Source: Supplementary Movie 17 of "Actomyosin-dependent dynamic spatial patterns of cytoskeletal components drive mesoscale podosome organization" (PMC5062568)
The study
The authors film fluorescently tagged cytoskeletal proteins in living human monocyte-derived dendritic cells and measure how the signal moves within clusters of podosomes, which are micron-sized adhesive structures with an actin core at the ventral membrane.

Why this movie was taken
To look at the contribution of the podosome cores. The untreated cell expresses WASP-GFP; WASP is known to sit at the base of the podosome actin core. Confocal imaging, one frame per 15 s, 37 °C, in a glass bottom dish. Right: WASP-GFP (grey) as a moving average of 10 frames. Left: arrows from image correlation analysis (twSTICS), each map calculated over 10 frames (2.5 min), drawn on a version of the images with static signal filtered out. Arrows show the direction of signal displacement; size and colour show its speed, from blue (0.00 µm/min) to red (0.50 µm/min). The printed clock runs from 0 to 22 min. Scale bar 10 µm.

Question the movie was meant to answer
Does the WASP signal move within the podosome cluster, and if so how fast and in what directions?

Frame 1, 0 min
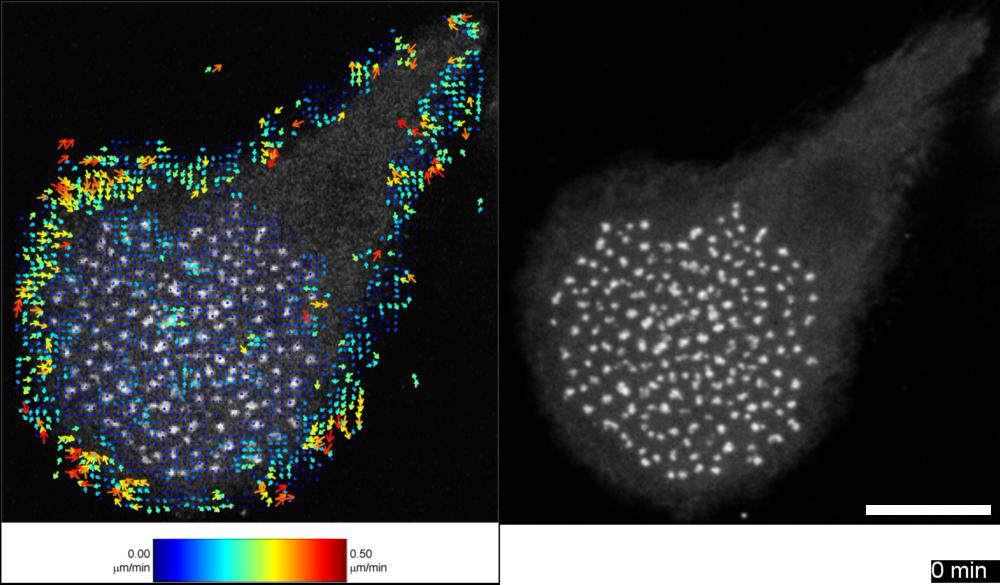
This dendritic cell grips the glass through a single large cluster of podosomes, well over a hundred, spread over about 20 µm beneath its broad end. In each podosome, WASP at the base of the core activates Arp2/3 to nucleate branched actin, which pushes against the membrane. Other work shows that a ring of integrin, talin and vinculin surrounds the core, and that myosin IIA-bearing actin filaments link it to its neighbours. Cores turn over within minutes, so WASP signal could shift because whole podosomes move, or because old cores dissolve while new ones form nearby. The experiment asks whether cores travel, and whether any motion is coordinated across the cluster.

At the start the cluster is well established: WASP is concentrated in discrete, fairly evenly spaced cores above a dim cytosolic pool, and the tapering extension has no cores. The cell is polarized, with the extension probably its rear, though one frame cannot show direction. Over this first 2.5 min window most of the cluster has near-zero velocity, with small patches around 0.1–0.2 µm/min and a few faster vectors. The fastest vectors lie at the cell margin, many pointing inward along the side opposite the extension. They probably report cytosolic WASP shifting with the moving edge, rather than core movement.

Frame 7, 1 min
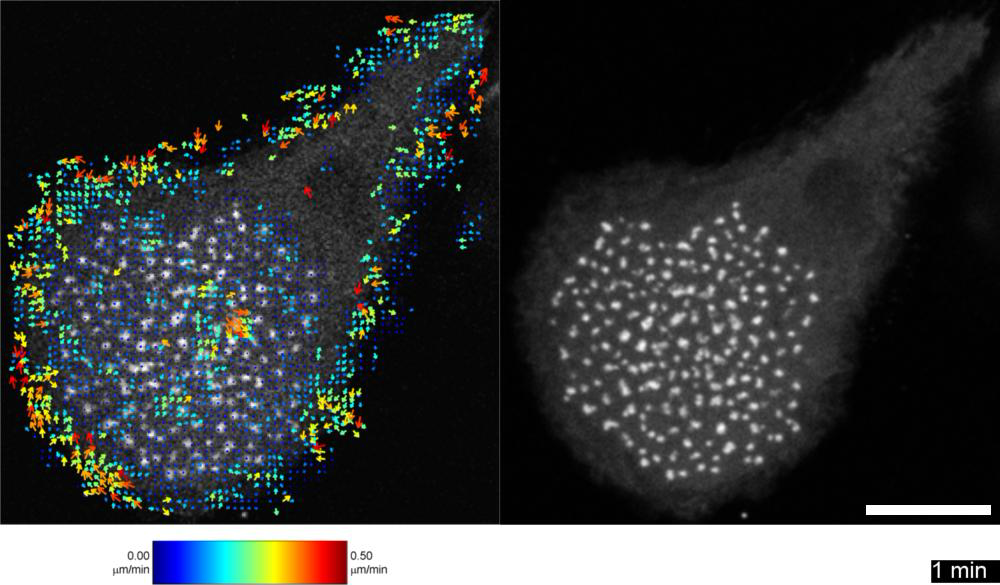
The podosome cluster holds its position while one core near its centre begins to come apart. On the side toward the extension, a single blurred core stretches and two brighter ends draw away from each other, while WASP there speeds up to about 0.3–0.4 µm/min in a patch 2–3 µm across. The vectors in the patch diverge, as expected if WASP is moving toward two ends at once. This is probably a core dividing, although a new core assembling beside a fading one would look similar.

At that peak speed, signal would cover about 1 µm per analysis window, roughly the spacing between neighbouring cores, so the event is core-sized. Slower patches of about 0.15–0.25 µm/min appear elsewhere without one shared direction. Most other cores can be matched between the two time points, so the adhesion is not moving as a unit.

A few micrometres away, toward the margin beside the extension's base, two close cores begin to gain WASP.

The cell outline barely moves and marginal vectors have mixed directions, so my earlier reading of edge-driven WASP displacement was too confident; weak, noisy edge signal may contribute.

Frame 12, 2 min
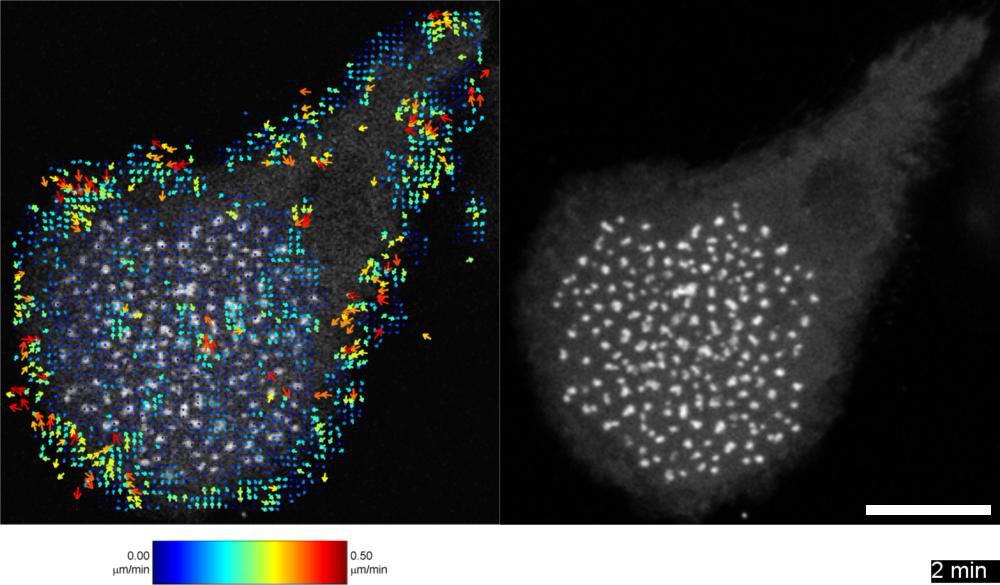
The core that was stretching resolves into two spots while the rest of the cluster stays anchored. The spots now lie about 1 µm apart. WASP speed beneath them stays at about 0.3–0.4 µm/min for roughly another 45 s, then drops to about 0.2. Division of one core fits this better than one core sliding.

A neighbouring patch 2–3 µm away, further from the extension, reaches about 0.4 µm/min roughly a minute after the first one peaked, where several crowded cores brighten and fade beside each other. Actomyosin links could pass tension from one core to the next, but the two patches overlap in time and independent turnover would look similar, so there is no clear evidence of a travelling wave.

Close by, a tight pair of cores gains WASP and looks almost joined, with little velocity beneath it. This is probably WASP recruitment, or partial fusion, rather than core travel: a core can change its content without moving far.

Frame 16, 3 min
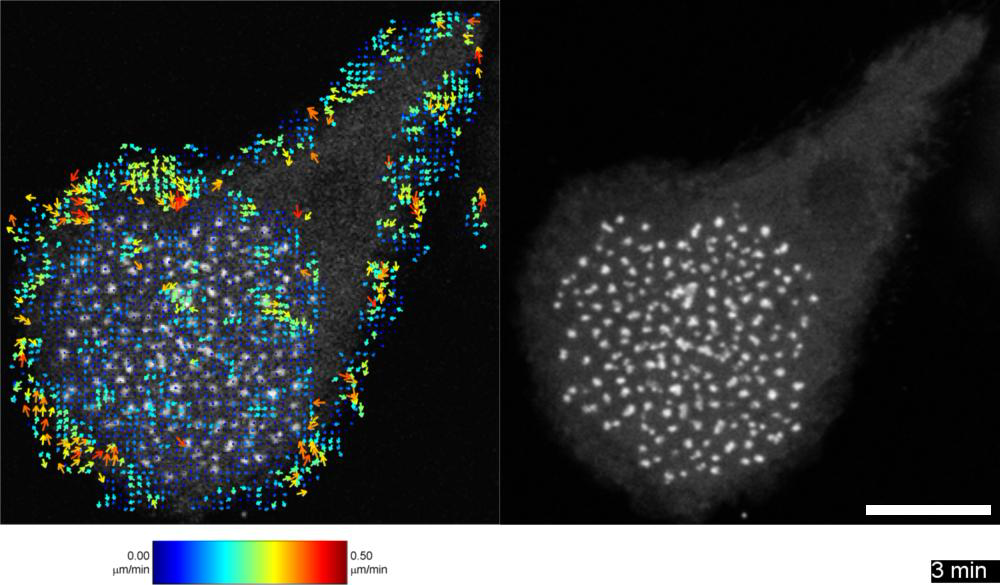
Activity in the podosome cluster has shifted to new neighbourhoods while most cores remain anchored. The central patches that were fast earlier fall to low speed. WASP now moves at about 0.2–0.3 µm/min beneath the tight, bright pair, mostly away from the extension, as the pair changes from a compact bar into a more elongated shape. I earlier read this pair as recruitment without travel; its WASP is now being redistributed, perhaps by one core sliding, or by assembly on one side.

On the flank nearer the extension, one bright core gains WASP and stretches toward the cluster's edge, with a new lobe on its outer side. The longer patch of motion there, at about 0.25–0.3 µm/min, follows this core and points mostly the same way. Assembly on the outer side of a single core explains it without several cores shifting together, and the two patches do not share a direction.

A small core at the rim facing the extension loses most of its WASP almost in place, probably by disassembly. Turnover therefore accompanies the local motion and could generate part of the apparent flow.

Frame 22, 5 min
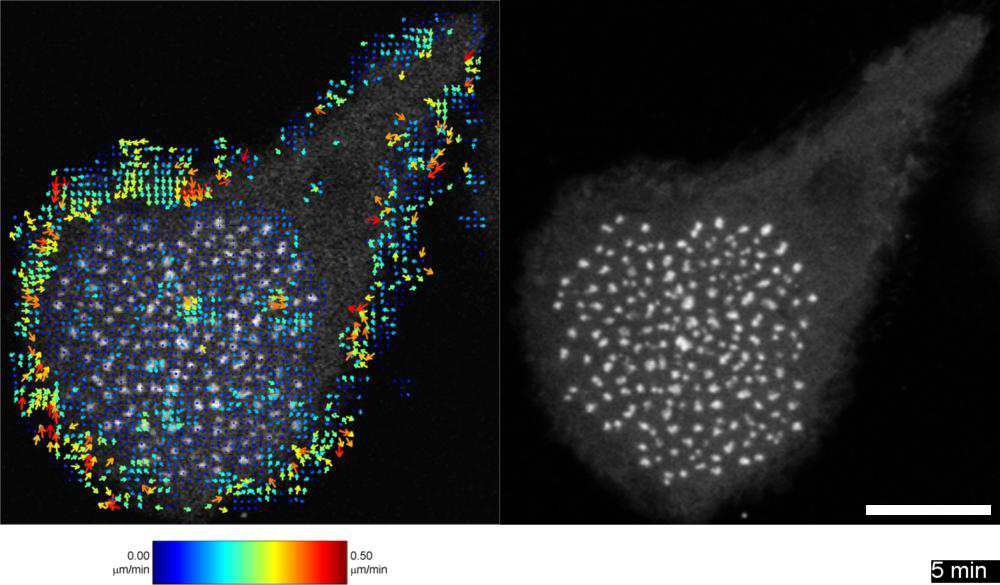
On the flank nearer the extension, a single podosome shifts its WASP outward. The core that had stretched fades at its inner end and holds its signal at its outer end, so its weight moves roughly half a micrometre toward the cluster's edge. WASP beneath it reaches about 0.4 µm/min, and stays fast for over a minute before easing slightly, in a spot 1–2 µm across. Because a continuous elongated core joins the two positions, this looks like assembly on one side with disassembly on the other, or a short slide, rather than replacement by a separate neighbour.

The bright pair resolves into one rounded core with dimmer signal beside it. Its WASP briefly moves fast in diverging directions, goes quiet, then picks up again, which fits splitting or unequal turnover better than steady travel. Deeper in the cluster, a chain of crowded cores becomes separate spots, one much brighter, with little velocity: probably local WASP recruitment or consolidation.

Along one stretch of margin beside the extension's base, vectors consistently point toward the cluster, so not all edge signal is disordered. Slight retraction or inward cortical flow could explain it.

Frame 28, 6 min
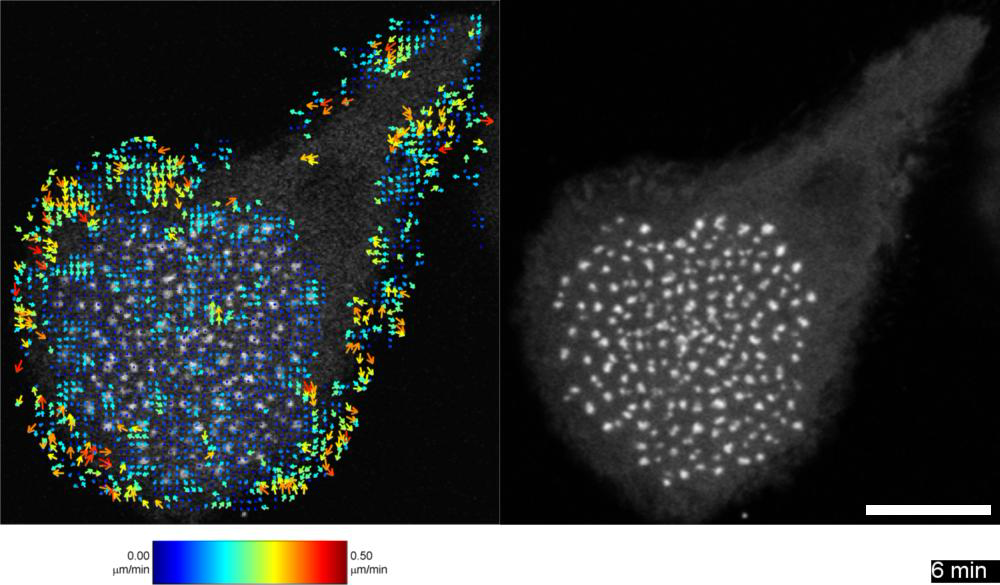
The cluster's central podosomes redistribute their WASP, while strong local motion gives way to weaker, scattered shifts. The large core left by the bright pair dims and is replaced by smaller spots. WASP there stays at about 0.3–0.4 µm/min for roughly the first 45 s, in changing directions that come to point mostly toward the margin beside the extension's base, then the active patch shrinks. Fission or unequal assembly and disassembly of neighbouring cores fits better than one core sliding. The bright core deeper in the cluster also dims into smaller spots, so its earlier consolidation was temporary.

The fast spot on the extension-side flank quiets within about 30 s. By the end, patches of about 0.1–0.2 µm/min are scattered across the cluster, including its rim, without a common direction, yet most cores remain anchored.

Inward motion beside the extension's base speeds up, then partly eases, with little net retraction of the outline. This favours cortical flow or ruffling over steady edge withdrawal.

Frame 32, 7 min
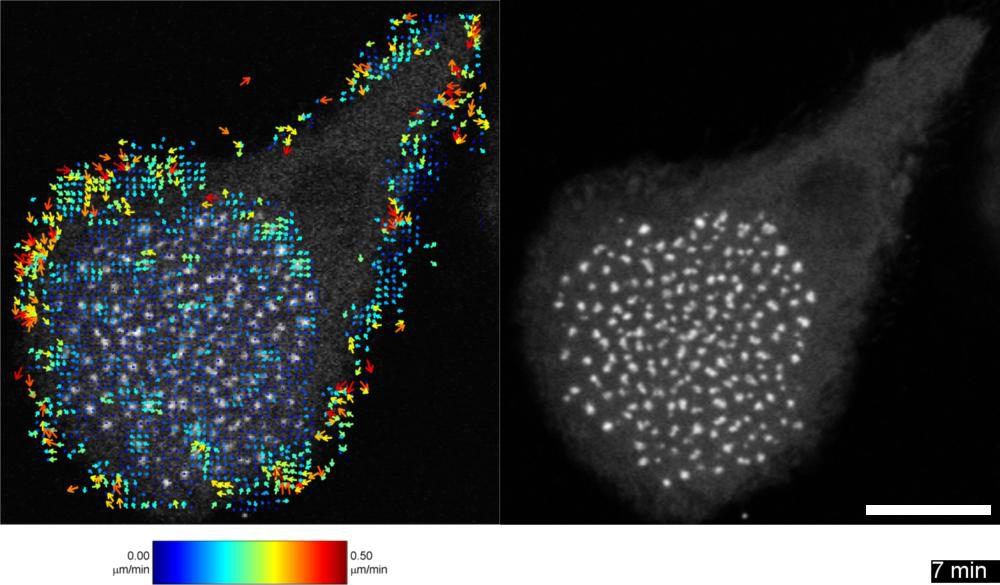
At the rim facing the extension, a large bright podosome core dims and separates into two smaller spots side by side. WASP motion around it builds to about 0.2–0.25 µm/min and lasts to the end of the interval, so this motion reports a core coming apart rather than one travelling along the rim.

In the interior, WASP motion becomes weaker and most cores remain anchored. The central patch that was moving at about 0.3 µm/min fades within roughly 30 s. Another, near the end opposite the extension, shows only a brief burst of fast, divergent vectors. Such short bursts fit unequal assembly and disassembly in adjacent cores better than sustained sliding, although correlation noise could contribute to the fastest vectors.

The inward motion at the margin beside the extension's base eases further, while faster vectors gather along the adjoining side of the cell. Their directions are mixed and the outline barely shifts, so ruffling is more likely than spreading or retraction.

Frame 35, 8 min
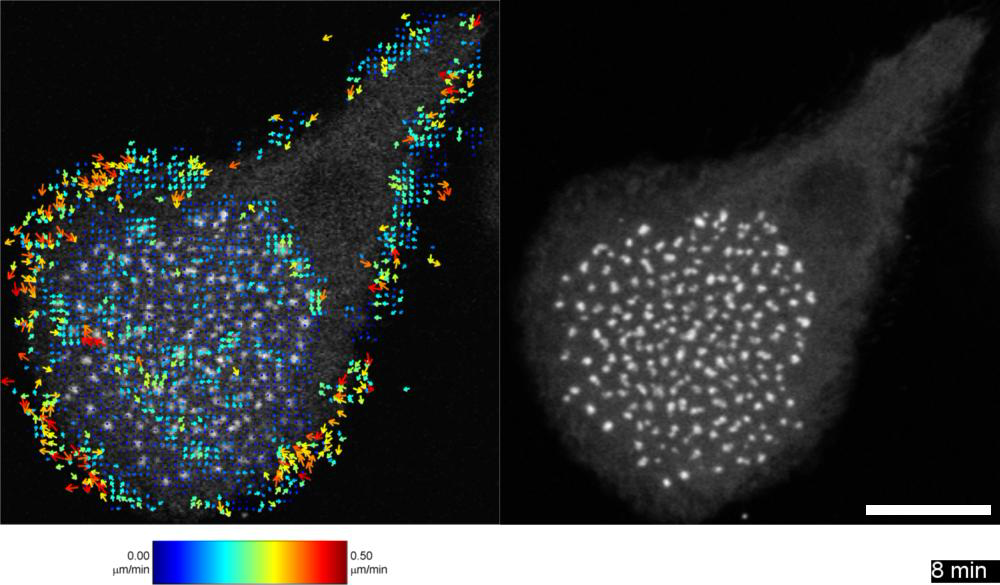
The podosomes stay anchored while WASP motion picks up again in the cluster's interior, so the quieter phase I described was short-lived. Over about 45 s, patches of roughly 0.15–0.25 µm/min spread through the middle of the cluster and toward the side away from the extension. Neighbouring patches point different ways, and nearly all cores keep their positions, which fits unsynchronized assembly and disassembly, or local tugging between linked cores, better than a cluster-wide flow.

Near the flank opposite the extension, one of two close cores spreads out and dims while its partner holds, and WASP in that core-sized spot rises to about 0.4–0.5 µm/min within the last 30 s. The fast vectors therefore sit on a core that is losing its compact shape, probably by disassembly, rather than on one sliding intact.

At the rim facing the extension, the motion seen earlier peaks near 0.3 µm/min, then eases, while a small patch appears further along the rim. This supports local turnover or small core shifts there. Marginal vectors remain fast, but the outline barely moves.

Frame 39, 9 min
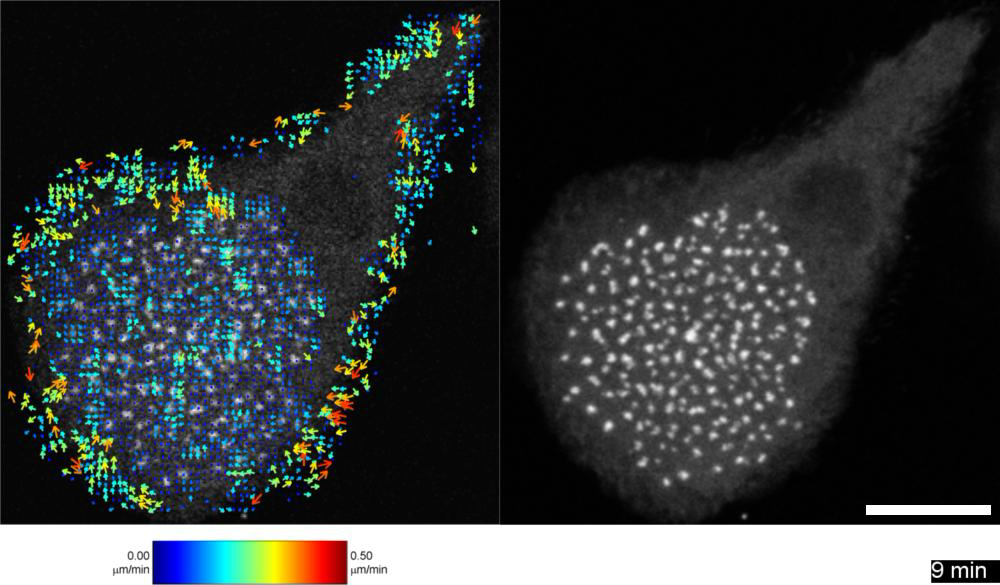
The cluster stays anchored while one central podosome gains WASP and the fastest interior motion settles. Near the middle, a core becomes clearly brighter and grows from about 0.6 to 1.0 µm² over the minute, with only low velocity beneath it. This fits WASP recruitment in place, or consolidation with a close neighbour, better than a core travelling in.

Near the flank opposite the extension, the core that was spreading thins to a faint tail reaching toward its neighbour, and its fast spot fades over about 45 s. The core has mostly disassembled, perhaps with some WASP joining the neighbour. Other interior patches mostly slow to about 0.1–0.2 µm/min and still lack a common direction.

At the cluster's edge beside the extension's base, WASP motion builds steadily from near zero to about 0.3 µm/min as a bright core there stretches and begins to dim. Motion at the rim facing the extension largely subsides. Along the margin beside the extension's base, many vectors point inward again without visible retraction, consistent with recurring cortical flow or ruffling.

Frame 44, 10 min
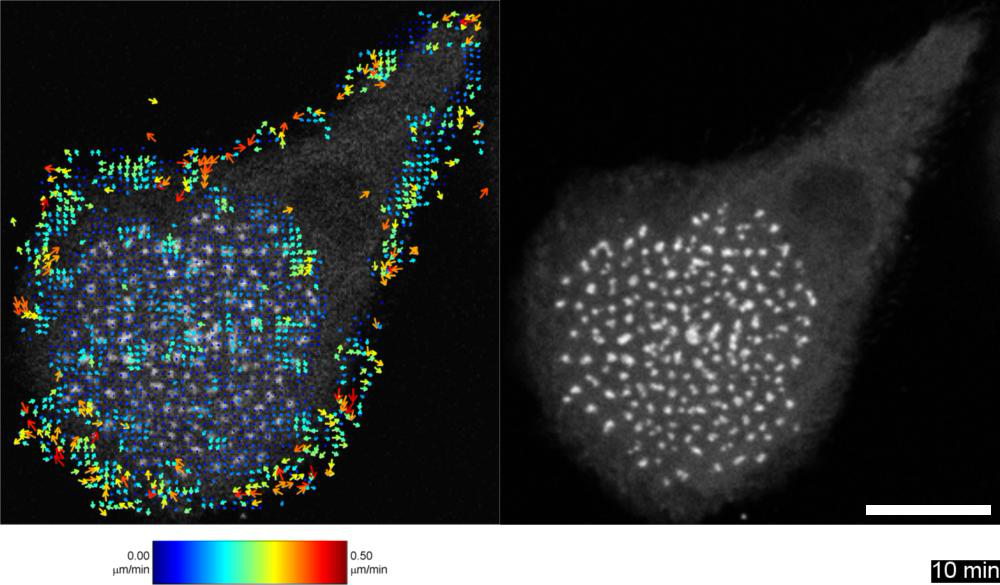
The cluster stays anchored while its central podosome spreads wider and stops gaining brightness. The core enlarges from about 1.0 to 1.25 µm² over the interval, but its middle peaks early and then begins to dim, so WASP is no longer simply accumulating there. Velocity around it reaches only about 0.2 µm/min, so the core widens in place. Other work measured WASP spots of about 0.4 µm in dendritic cell podosomes (PMC6858452), so this core is unusually large.

At the edge beside the extension's base, a podosome core breaks into fragments and loses most of its WASP, the strongest loss in the cluster. Motion there reaches about 0.4 µm/min, pointing outward, then falls away within about 30 s as the signal disappears. Disassembly explains both the fast vectors and their abrupt end.

Slow patches of about 0.15–0.2 µm/min rise on the flank opposite the extension and along the extension-facing side, then shrink. Further along that side, another patch builds over roughly 45 s to 0.25–0.3 µm/min where a bright rim core is fading. Vectors at the cell margin stay fast and mixed, with little net movement of the outline.

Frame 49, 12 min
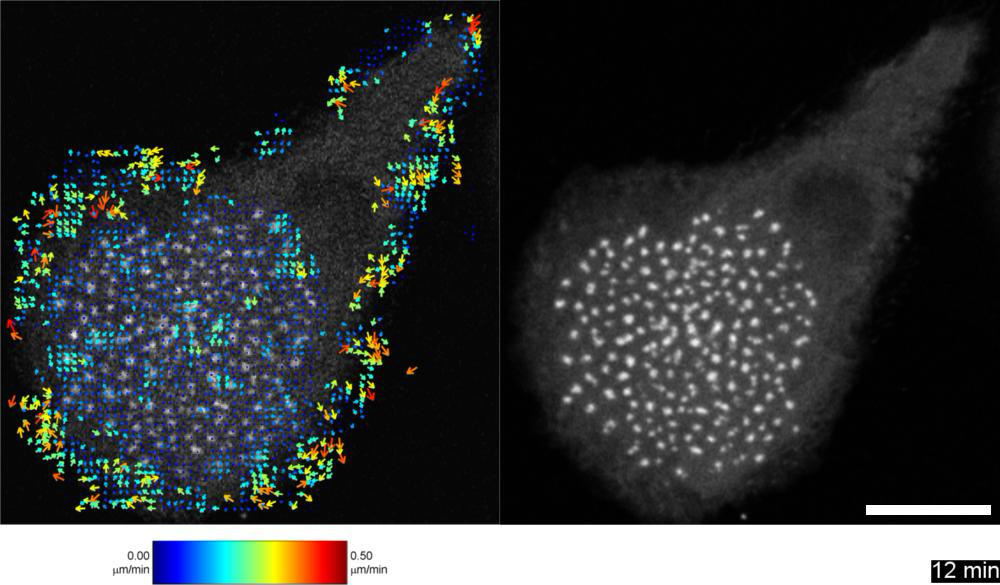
The large central podosome core comes apart from the inside while the adhesion as a whole stays anchored. Its middle darkens by almost half while signal near its edge falls much less, and by the end two separate cores stand about 1 µm apart where one had been. WASP around it moves mostly at 0.15–0.25 µm/min in small patches with changing directions, and the few faster vectors are brief. Fission of an overgrown core fits this better than a slide; loading and division might let the cell remodel single podosomes without releasing its grip, but that is a guess.

Most other interior patches slow or shrink by the end. The exception is the rim nearest the extension's base, where motion of about 0.2–0.3 µm/min persists with one dip. The bright core that stood there has faded to faint spots, so the persistent vectors probably report slow disassembly. Marginal motion stays mixed, with little change in outline.

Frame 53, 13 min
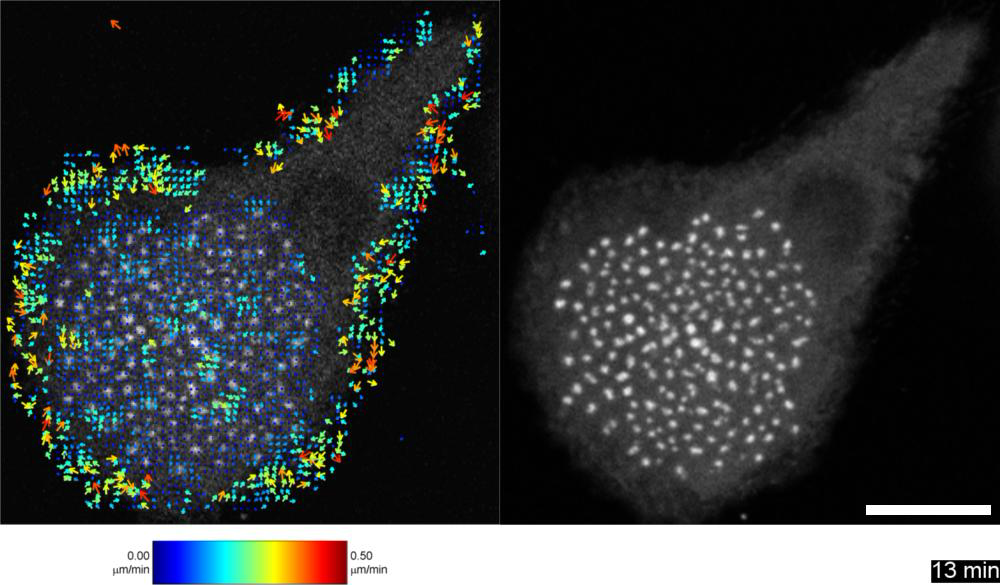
The two cores left by the divided central podosome both load WASP, and a third core about 5 µm away, toward the side opposite the extension, brightens too. The central pair stands about 1 µm apart, and both members become rounder and brighter over the minute while the cluster stays anchored. Velocity beneath them is mostly no more than about 0.15 µm/min, so recruitment in place fits better than cores sliding in. Renewed loading after division supports repeated gain and loss in podosomes, though not any fixed period.

Within a few micrometres of the central cores, WASP in two small patches builds to about 0.2–0.25 µm/min and persists. The cores there shift little, so uneven turnover or local tugging remains likely. At the rim nearest the extension's base, the persistent motion dwindles to a few vectors, following the loss of the core there. Beside the extension's base, many marginal vectors turn inward again without obvious retraction, consistent with recurring cortical flow or ruffling.

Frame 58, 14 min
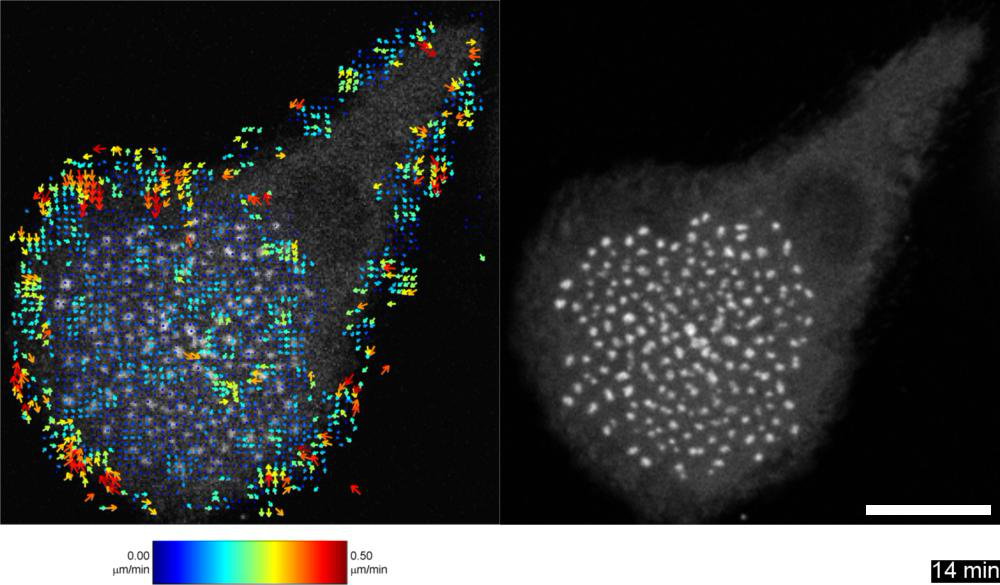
The two central podosomes take opposite courses while the cluster stays anchored. The one nearer the extension's base keeps gaining WASP and becomes larger, while its partner about 1 µm away dims and breaks into a short row of spots. Fast vectors beside the failing core are few and change direction, which fits fission or uneven disassembly better than sliding. The other loaded core, about 5 µm away, dims only slightly, so loaded cores do not cycle in step, even as close neighbours.

Just beyond the central cores, the persistent WASP patch climbs to about 0.3 µm/min, then eases, as two crowded spots fade and a diffuse one appears about 0.7 µm outward. Slow motion of 0.1–0.2 µm/min spreads through the interior. A new patch builds at the extension-facing rim.

At the rim by the extension's base, one small core fades almost in place while vectors beside it speed up to over 0.4 µm/min. This apparent flow probably reflects disassembly.

Along the margin beside that base, inward motion strengthens to about 0.4–0.5 µm/min with little retraction, again favouring cortical flow or ruffling.

